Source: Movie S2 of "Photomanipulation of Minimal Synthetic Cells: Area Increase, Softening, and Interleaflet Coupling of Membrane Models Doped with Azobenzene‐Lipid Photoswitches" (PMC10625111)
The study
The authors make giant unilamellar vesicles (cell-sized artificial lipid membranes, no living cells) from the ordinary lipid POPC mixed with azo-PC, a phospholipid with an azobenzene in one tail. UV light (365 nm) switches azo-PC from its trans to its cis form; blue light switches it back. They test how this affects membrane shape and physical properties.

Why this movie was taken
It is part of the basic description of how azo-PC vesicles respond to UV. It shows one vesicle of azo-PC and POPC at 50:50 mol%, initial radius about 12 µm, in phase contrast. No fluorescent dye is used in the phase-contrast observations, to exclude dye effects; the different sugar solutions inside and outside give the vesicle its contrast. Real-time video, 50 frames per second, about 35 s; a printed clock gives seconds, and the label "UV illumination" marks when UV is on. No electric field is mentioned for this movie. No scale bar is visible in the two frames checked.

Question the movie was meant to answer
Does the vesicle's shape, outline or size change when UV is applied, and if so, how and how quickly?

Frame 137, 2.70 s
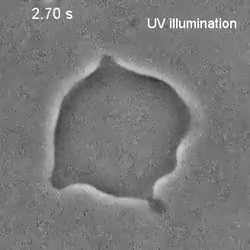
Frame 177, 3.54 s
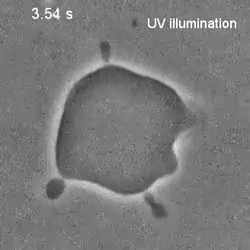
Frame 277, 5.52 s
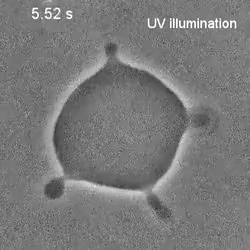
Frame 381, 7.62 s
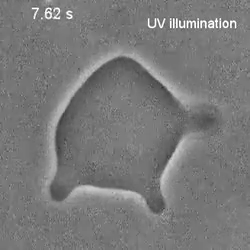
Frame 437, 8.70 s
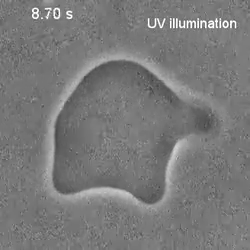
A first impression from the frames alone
Outward buds form and are completely taken back while UV stays on. Seen: buds appear from about 2.5-3 s, four are present by 5.52 s, and all are merged into the body by 10.08 s without any change in the UV label. Known: at fixed area and volume, a lasting curvature preference should keep narrow-necked buds stable. Inference: the stimulus is sustained but the response adapts, so some asymmetry between leaflets or some dynamic compression decays within seconds. Unequal conversion is not required to start budding: equal expansion of both leaflets around a fixed volume can already favour buds when lipid numbers in each leaflet are fixed, as with heated vesicles. The retraction is the harder part, because ordinary phospholipid flip-flop is usually much slower.

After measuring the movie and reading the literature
Vesicle buds retract under constant UV light
When UV light makes the light-sensitive membrane of an artificial vesicle expand, the vesicle pushes out small buds and then takes them all back within about ten seconds although the light stays labelled as on; the paper itself reports this, and I found no explanation of it there for vesicles without an electric field.

What cannot be tested comes first: nothing in these movies measures lipid exchange between leaflets, vesicle volume, true membrane area or lamp power. The retraction is seen; its cause is not.

An artificial vesicle half made of the light-switchable lipid azo-PC responds to UV in three steps. Its projected area grows 20% within about half a second of the first sampled labelled frame. The surplus membrane then ripples and pinches into four outward buds, visible together by 5.52 s. Finally all 4 of 4 buds widen and flow back. Solidity, a measure of how convex the outline is, falls from 0.991 to 0.674 at 4.56 s, is half-recovered at 8.52 s and passes 0.98 at 11.88 s, with the UV label present throughout. At 10.08 s the right-hand bud is still a broad lobe, slightly later than the first reader said.

It repeats in 3 of 3 opened movies of vesicles made with 50-100% azo-PC. Both S3 vesicles form mostly open lobes and recover by about 8 s. The main S1 vesicle retracts necked buds more slowly. S6 loses many small buds one by one under an electric field. One POPC vesicle, field on, makes none (my area measurement of it failed). One vesicle given azo-PC from outside still has tubes in the last sampled frame, but its UV episode is too short to be decisive.

The paper already reports this. The Figure 1D caption, about this vesicle, says that budding and bud re-adsorption occur over time; Figure S1 shows the S3 pair. In the text I read, only the field-driven case has a stated cause.

The most economical reading is that area is made faster than the whole vesicle can reshape, so surplus goes into buds and later coarsens. Evidence against that as a full account: necks hold for seconds, longer than a rough hydrodynamic time, so a temporary curvature bias is probably also present; and a fixed-volume oblate gives only 3-9% more area, below the paper's roughly 18%. Rim contrast falls from -37 to -21 and recovers only to -30, so water entry is not excluded. Fast leaflet adaptation, the first reader's idea, stays possible, but simulated barriers speak against plain flip-flop.

In the other azobenzene papers opened, recovery needed different light or the end of UV. Retraction under steady UV is a useful detail, and a published one; only the timings are added here.

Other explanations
1. Decaying leaflet imbalance through cis-lipid flip-flop or UV-induced defects (0.22). For: closed-neck buds persist seconds and, in S6, open one after another; tubes persist in S8, where azo-PC was added from outside. Against: simulated barriers 47-50 kJ/mol for all species and hour-scale flip-flop inferred by the authors. Defects untested. S8 is one vesicle, different preparation, already protruding before UV and partly refocused, and its UV episode (about 13 s sampled) is shorter than S1 needed to retract, so it is weak support.
2. Volume gain through pores (0.13). For: projected area +29%; rim contrast -37 before UV, -21 at 8-10 s, -30 at the end; halo 55 to 47; the oblate mismatch. Against: contrast partly recovers, and flattening or focus also lowers it. Undecided.
3. Incomplete or uneven conversion during UV (0.08). For: S1 is slower to bud and to retract (but larger, 100% azo-PC, other lamp). Against: response constant about 0.5 s at 10-25 mol%; not measured at 50%.
4. Electric field pulls buds in (the paper's account of S6). May act in S6; cannot explain S1-S3, for which no field is mentioned.
5. Lamp drift, focus or label artefact (0.04). Against: repeats in phase contrast and confocal. S1's later frames do look refocused or dimmer, and lamp power is unrecorded.
Remainder: other causes.

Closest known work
Nearest: PMC10625111 (source, opened): same vesicle, same phenomenon, named in the caption. Left as new here: only timings (solidity half-loss 2.88 s, minimum 4.56 s, half-recovery 8.52 s) for one vesicle, plus timings for two S3 vesicles.
PMC6096984 (passages opened): F-azo in giant vesicles, UV area increase and budding through spontaneous curvature; buds retract with light of a different wavelength.
PMC9536078 (passages opened): dazo-PC-doped vesicles, budding in 48% of 25 after prolonged UV; recovery with green light.
PMC9780837 (passages opened): azobenzene amphiphile, budding explained by area-difference elasticity; recovery seconds after UV is interrupted.
PMC9221121 (passages opened): photolipid DAGs, field used to prevent budding; no retraction passage found.
PMC10598287 (abstract only) and PMC11187966 (abstract only): asymmetry-driven budding; UV-created area stored in nanotubes.

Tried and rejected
Dark-threshold segmentation lost buds or opened the ring around 5-8 s; replaced by a marker watershed. Checks gave no usable result. The automatic area measurement of the POPC control failed (sd 8394) and is discarded, so that control rests on frames and the paper's flat trace; it is also imperfect because the field was on. S6 bud numbers and S1 were judged by eye. Contrast as a leakage test was inconclusive. Missing tests that these files cannot supply: UV pulses, lamp-power record, leaflet-exchange assay, side view for true area and volume.

